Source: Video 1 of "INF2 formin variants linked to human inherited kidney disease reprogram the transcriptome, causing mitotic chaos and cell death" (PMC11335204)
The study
The authors express normal or disease-linked variants of INF2, a protein that polymerizes actin, in cultured kidney epithelial cells and other cells, and examine the consequences for the cells, including how they divide.

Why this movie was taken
It follows live MDCK cells (dog kidney epithelium) in mitosis that express INF2 L76P, a variant causing the kidney disease FSGS alone. Four panels show the same field: top left, merge; top right, GFP-sec61, an endoplasmic reticulum (ER) membrane marker (green in the merge); bottom left, INF2 L76P (probably the Cherry fusion, red in the merge; faint signal); bottom right, SiR-DNA, a DNA stain (blue in the merge). The spindle itself is not labelled. White arrowheads were added by the authors. There are 26 frames; the printed clock runs from 00:00 to 00:50, read here as hours:minutes (about 2 min per frame), though the unit is not printed. Scale bar 5 µm.

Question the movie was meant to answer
How are ER membranes and chromosomes arranged relative to each other over time in dividing cells expressing this INF2 variant?

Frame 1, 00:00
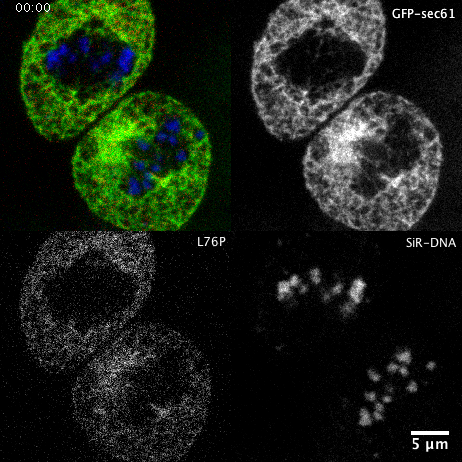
Two neighbouring kidney epithelial cells have rounded up for mitosis, and both look to be in prometaphase: their chromosomes are condensed but not yet gathered into a compact plate. Normally the nuclear envelope breaks down, its membrane merges into the ER, and spindle microtubules capture and align the chromosomes while the ER is largely kept out of the spindle region. That exclusion matters because membrane among chromosomes can hinder their capture and segregation. INF2 assembles actin, and one of its isoforms is anchored to the ER; L76P lies in the inhibitory domain, so this variant is probably overactive. The movie tests whether chromosomes and ER still sort themselves out.

In the upper cell, sec61-labelled ER surrounds a large, nearly membrane-free zone, presumably the spindle region, with chromosomes strung loosely across it and clustered at both ends. The lower cell is less orderly: its chromosomes are scattered, one of them out near the cortex, and dense ER is massed on the side facing the neighbour, with a smaller bright patch pushing in among chromosomes from the opposite side. The faint L76P signal follows the ER in both cells, including these dense patches, consistent with ER association. One frame cannot tell whether this disorder is an early stage or a lasting defect.

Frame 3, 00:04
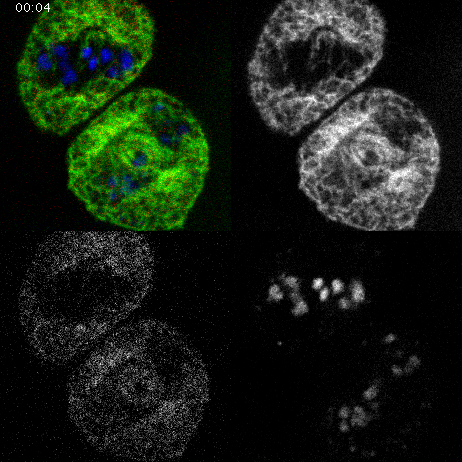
In the lower cell, the ER is failing to stay out of the chromosome region. Sec61-labelled membrane extends into the clear zone by 00:02, at the authors' arrowhead, and by 00:04 it forms concentric layers around a small core where one chromosome lies. The remaining chromosomes sit in two separate groups, one in a pocket near the far cortex. This happened within minutes, so existing ER was probably rearranged rather than newly made. L76P faintly traces the same layers, placing the variant on the invading membrane.

Neither actin nor microtubules are labelled here. In a companion recording of an L76P cell stained for F-actin, ER carrying the variant entered the spindle zone without detectable F-actin on it, so a local actin push is not the favoured explanation. A misshapen spindle may instead be failing to exclude the ER: pathogenic INF2 is reported to fragment centrosomes and produce multipolar spindles, with ER entering when mitosis is delayed (PMC11589041). The layers could also surround a spindle pole, and chromosomes look dimmer here, so tilt out of the optical section may contribute.

The upper cell keeps a clear zone, but it is narrower and ER strands now reach in between chromosomes, which still form a loose band rather than a compact plate.

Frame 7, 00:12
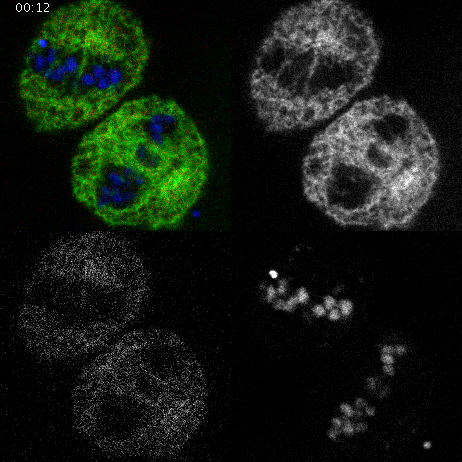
In the lower cell, ER now divides the chromosomes into separate compartments. The outer concentric layers were short-lived: by 00:06 they had given way to a broad membrane band between the two main chromosome groups. Their core persisted, and one chromosome stays in a small ER-bounded pocket inside that band, which widens by 00:12. Sec61-labelled ER then surrounds three pockets, two large and one small, each holding chromosomes. The three groups lie roughly along one line, so this is probably a metaphase-like alignment interrupted by ER rather than random scatter. The chromosomes remain condensed and loose within their pockets, which argues against nuclear envelopes reforming, though the pockets may connect outside this optical section. L76P remains faintly present on the intervening ER.

The upper cell gathers its chromosomes into a tighter band by 00:08–00:10, but ER strands already span its clear zone at 00:08 (arrowhead). At 00:12 one strand passes through a gap between two chromosome groups, either separating them or occupying an existing gap. From 00:06 a compact, very bright DNA spot sits beyond one end of the band near the cortex. It is brighter than any chromosome, so it may be a DNA fragment or debris rather than an unaligned chromosome. Neither cell has begun visible anaphase.

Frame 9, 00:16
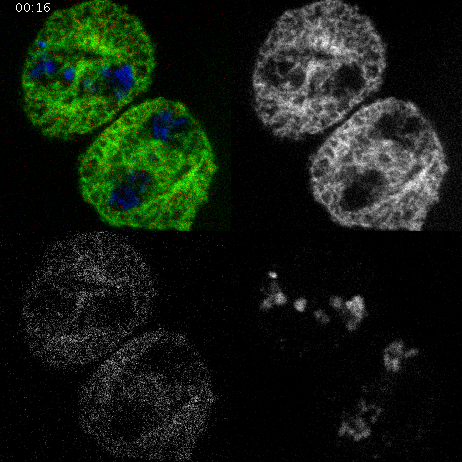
The ER now breaks up the upper cell's chromosome band too. At 00:14 its chromosomes still form a tight line with one gap, and the clear zone has shrunk to about half its starting area and is divided by strands. By 00:16 a thicker ER wedge fills the middle, with larger chromosome groups at either end and a few isolated chromosomes between them. The groups lie apart along the band rather than across it, which argues against ordinary anaphase. They also stay in line, with almost no added scatter across the band, so the plate has opened a gap rather than lost its alignment. L76P is faintly visible along the wedge.

In the lower cell, ER fingers enter the pockets at 00:14. By 00:16 the small central pocket is gone and a broad ER mass lies between two chromosome groups, so the three compartments were shifting spaces, not stable enclosures. The middle chromosomes may have joined a neighbouring group or left the section. The dense ER on one side has drawn into a straight band, perhaps along unlabelled microtubules.

DNA signal has dimmed in both cells, so a focus change may exaggerate the separation; a section through a ring-shaped plate could also show two groups with ER between them.

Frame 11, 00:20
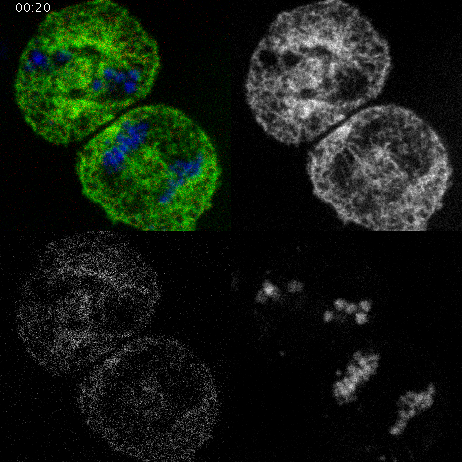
The lower cell has entered anaphase despite the ER running through its chromosomes. At 00:18 each of its two chromosome groups splits in two, giving four clusters, and by 00:20 these have resolved into two roughly parallel bars, one near the neighbouring cell and one on the opposite side. The split runs across the line joining the groups, which supports the earlier reading of a metaphase plate interrupted by ER. Both groups separate together, so they probably shared one spindle, and the checkpoint presumably judged attachment sufficient. The plate may have been a ring with ER in its hole.

Sec61-labelled ER, with faint L76P, stays between the separating sets, including thin strands along the division axis. No chromosome clearly lags, at least in this section.

The upper cell shows no anaphase. Its ER wedge broadens into a central mass (arrowhead at 00:18) between the two chromosome groups, and chromosomes at one end now sit in small ER-bounded pockets. The lower cell's outcome shows that such a gap alone need not prevent segregation.

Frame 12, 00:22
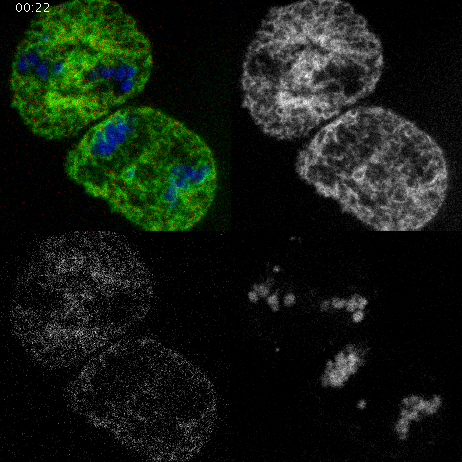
The lower cell's anaphase continues, but one chromosome or fragment has been left behind in the midzone, and ER surrounds it. The two main sets move well apart as the cell lengthens along the same axis, so spindle elongation probably contributes. Between them lies a single DNA spot, coinciding with a bright sec61-labelled ring. The earlier note saw no clear laggard; this one was probably outside the section or hidden.

The ER may have trapped this chromosome, or a poorly attached chromosome may have lagged first and then gained membrane. ER normally wraps chromosomes late in anaphase to rebuild the envelope, yet the main sets lack a comparable complete rim. If the laggard stays isolated, it could become a micronucleus. L76P is too faint to show enrichment on the ring.

The upper cell still has not entered anaphase: dense ER separates its two chromosome groups, and small DNA spots lie outside the band, possibly unaligned chromosomes.

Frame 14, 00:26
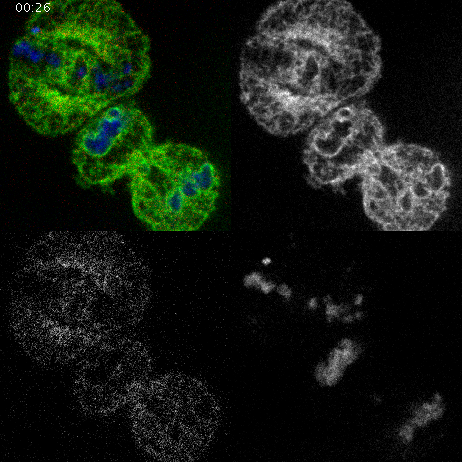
The lower cell moves into telophase, rebuilding nuclear envelopes around its two chromosome sets while ER indents or subdivides them. By 00:24 sec61-labelled ER hugs the set nearer the neighbouring cell, whose DNA forms one continuous bar, and by 00:26 it makes a notched, lobed rim with a small separate ring around DNA at one end. The far set occupies about three ER-bounded compartments, so this daughter may form a lobed or fragmented nucleus, although the compartments could connect outside the section. The main sets' rims followed the laggard's ring within about two minutes, so that ring may have been early envelope assembly rather than trapping.

Cytokinesis overlaps: the furrow indents mainly one side at 00:24, then narrows the cell to an ER-filled neck by 00:26, presumably through an actomyosin ring. The laggard keeps its ring at 00:24; by 00:26 its DNA is faint beside the neck, in the far daughter.

The upper cell remains unsegregated. Its central ER mass opens into a pocket holding a chromosome, and the chromosome groups spread further along the band. L76P remains diffuse along the ER.

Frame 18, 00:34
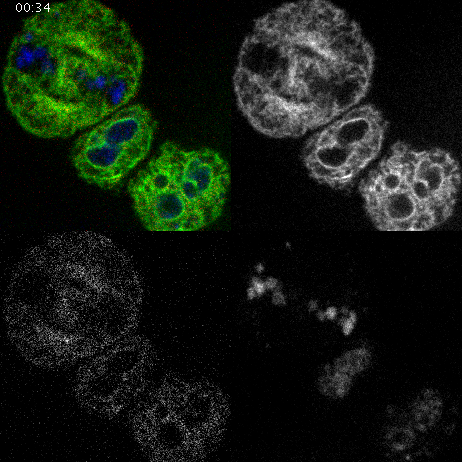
The lower cell's daughters have returned to interphase-like nuclei, but neither has a single smooth one. By 00:28 the ER-filled neck is gone and a gap separates the daughters, though a thin midbody bridge could persist outside the section. Their ER-bounded compartments then swell and round up while the DNA dims and spreads, as expected when closed envelopes resume nuclear import and chromosomes decondense. The near daughter forms two large lobes meeting at a waist. An ER cleft cuts into its chromosome bar from 00:28–00:30, but DNA still runs across the waist, so this is probably one bilobed nucleus. The far daughter holds about four compartments. One of the two smallest holds faint DNA where the laggard lay and stays apart, which supports the micronucleus prediction. Two others adjoin, with a shared DNA patch and a weak wall between them by 00:34, so they may be lobes of one nucleus rather than fragments. L76P stays in the surrounding ER, outside the nuclei.

The upper cell still has condensed chromosomes and no anaphase. Its ER-ringed central chromosome remains until 00:32; ER fills that pocket by 00:34, leaving chromosomes mainly in two end groups. A checkpoint delay is likely, but neither attachment nor checkpoint proteins are labelled.

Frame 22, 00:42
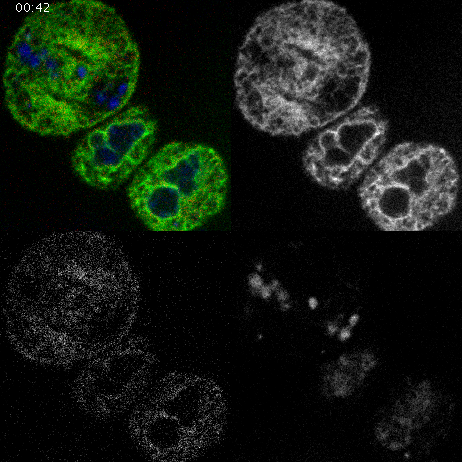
The lower cell's daughters keep maturing into interphase with lobed nuclei, some of whose compartments are connected. In the near daughter, the two lobes share an open waist from 00:36, supporting one bilobed nucleus. A small sec61-rimmed compartment with faint DNA sits beside the waist; at 00:42 the membrane between it and one lobe is missing, so it is probably a bud of that nucleus rather than a separate micronucleus. In the far daughter, the wall between two adjoining compartments is weak from 00:36, and at 00:42 they form one irregular space beside a large round one. The smallest compartment vanishes in the same frame. Both daughters change at once, so the optical section probably shifted, exposing connections and hiding the small compartment, rather than nuclei fusing within two minutes. L76P remains outside the nuclei.

The upper cell still has condensed chromosomes, over 20 minutes after its neighbour entered anaphase. One chromosome or small cluster remains isolated in an ER-bounded central pocket, while the chromosomes nearest the daughters spread through a widening clear space. The chromosomes keep to one broken line, but ER is rearranging without letting them close into a compact plate, consistent with prolonged checkpoint arrest.

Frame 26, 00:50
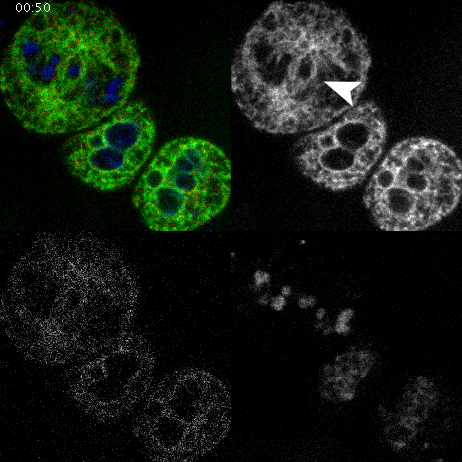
The upper cell ends the movie still in mitosis, 30 minutes after its neighbour entered anaphase, with ER still running through its chromosomes. They keep to a long broken line, nearly continuous in this section at 00:44–00:46, but no compact plate and no separating sets follow. By 00:50 sec61-labelled membrane encloses a central chromosome in an elongated pocket, and strands cross the band beside it (arrowhead), several roughly parallel, as if following unlabelled spindle fibres. Persistent condensation fits a checkpoint delay; in other cells, chromosomes wrapped in ER keep the checkpoint active and prolong mitosis (PMC9066052). Arrest cannot be proven before the recording stops.

The lower cell's daughters keep their lobed or fragmented nuclei. The near daughter's small compartment is fully rimmed again at 00:44, and its open waist narrows or closes in this section by 00:48, through constriction or a focal shift. The far daughter's smallest compartment returns at 00:44, so it had probably left the section rather than fused, and by 00:48 the irregular space again appears as two. Connections seen in one plane and lost in the next therefore leave the true number of nuclei unresolved. L76P stays faint and largely outside the nuclei.

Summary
In dividing cells, the spindle aligns and separates chromosomes while the ER normally stays largely outside, then supplies membrane for new nuclear envelopes. Here two neighbouring kidney cells begin in apparent prometaphase (00:00), and sec61-labelled ER moves into their chromosome regions. In the lower cell it forms layers by 00:04 and separates chromosomes into three shifting pockets by 00:12. That cell nevertheless starts anaphase at 00:18–00:20, with both chromosome groups splitting along one axis, and leaves a DNA spot in an ER ring at 00:22. Envelope membrane and the furrow appear at 00:24–00:26. By 00:34 the daughters have decondensing chromosomes in lobed or multi-compartment nuclei, which persist to 00:50. In the upper cell, ER strands span the clear zone by 00:08 and give way to a wedge and then a central mass, while the clear area falls from about 63 to 21 square micrometres by 00:16. Its chromosomes stay in a broken line, condensed and unsegregated at 00:50, probably held by the checkpoint. INF2 L76P faintly follows the ER throughout.

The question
ER membranes intermingle with chromosomes instead of staying around them. They cross or divide the chromosome band before anaphase (00:04, 00:08, 00:12, 00:16), lie between the separating sets (00:20–00:22), and enclose chromosomes in several compartments afterwards (00:26–00:50). The upper cell keeps ER among condensed chromosomes to the end. The movie answers the spatial and temporal question clearly for these two cells, within one optical section. It answers the cause only partly: ER invasion precedes the abnormal nuclei, but spindle and actin are unlabelled. Companion recordings help. In an L76P cell, invading ER carried the variant but no detectable F-actin, which argues against actin pushing membrane in locally. In a cell with normal INF2, that protein, the only membrane-associated label there, briefly entered the early spindle, cleared within about 8 minutes, and stayed out through anaphase; each daughter formed a single compact nucleus. Lasting rather than early entry may therefore be the abnormality, although that recording has no ER marker. The authors' review describes fragmented centrosomes, multipolar spindles and delayed mitosis, with ER invading during the delay (PMC11589041). ER filling gaps left by a faulty spindle is thus the better-supported account, but it is not shown here.

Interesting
1. The near daughter's two lobes may arise in telophase rather than being copied from the divided plate. Two chromosome groups exist before anaphase (00:16), yet the near set is one continuous bar at 00:22–00:26, and its waist and ER cleft appear at 00:28–00:30. I am moderately confident of the sequence, less of the cause. Tracking chromosomes in 3D, with a lamin marker and a nuclear import reporter, would test it and distinguish lobes from separate nuclei.

2. ER-divided chromosomes are compatible with anaphase in one cell but not its neighbour during the recording. Kinetochore attachment may matter more than ER position: in other cells, ER-wrapped chromosomes lack stable attachment and keep the checkpoint signalling (PMC9066052). Confidence is low with one cell each; labelling kinetochores, Mad2 and microtubules, or inhibiting Mps1 in delayed cells, would test it.

3. The DNA spot in the midzone has a bright ER ring about 1 µm across at 00:22, before comparable rims are seen on the main sets. ER may have trapped it, or envelope assembly may simply have begun early there. I am confident of the ring, unsure of its meaning. Rapid 3D imaging with kinetochore and early envelope markers would separate these, and would show whether it becomes the far daughter's small compartment.

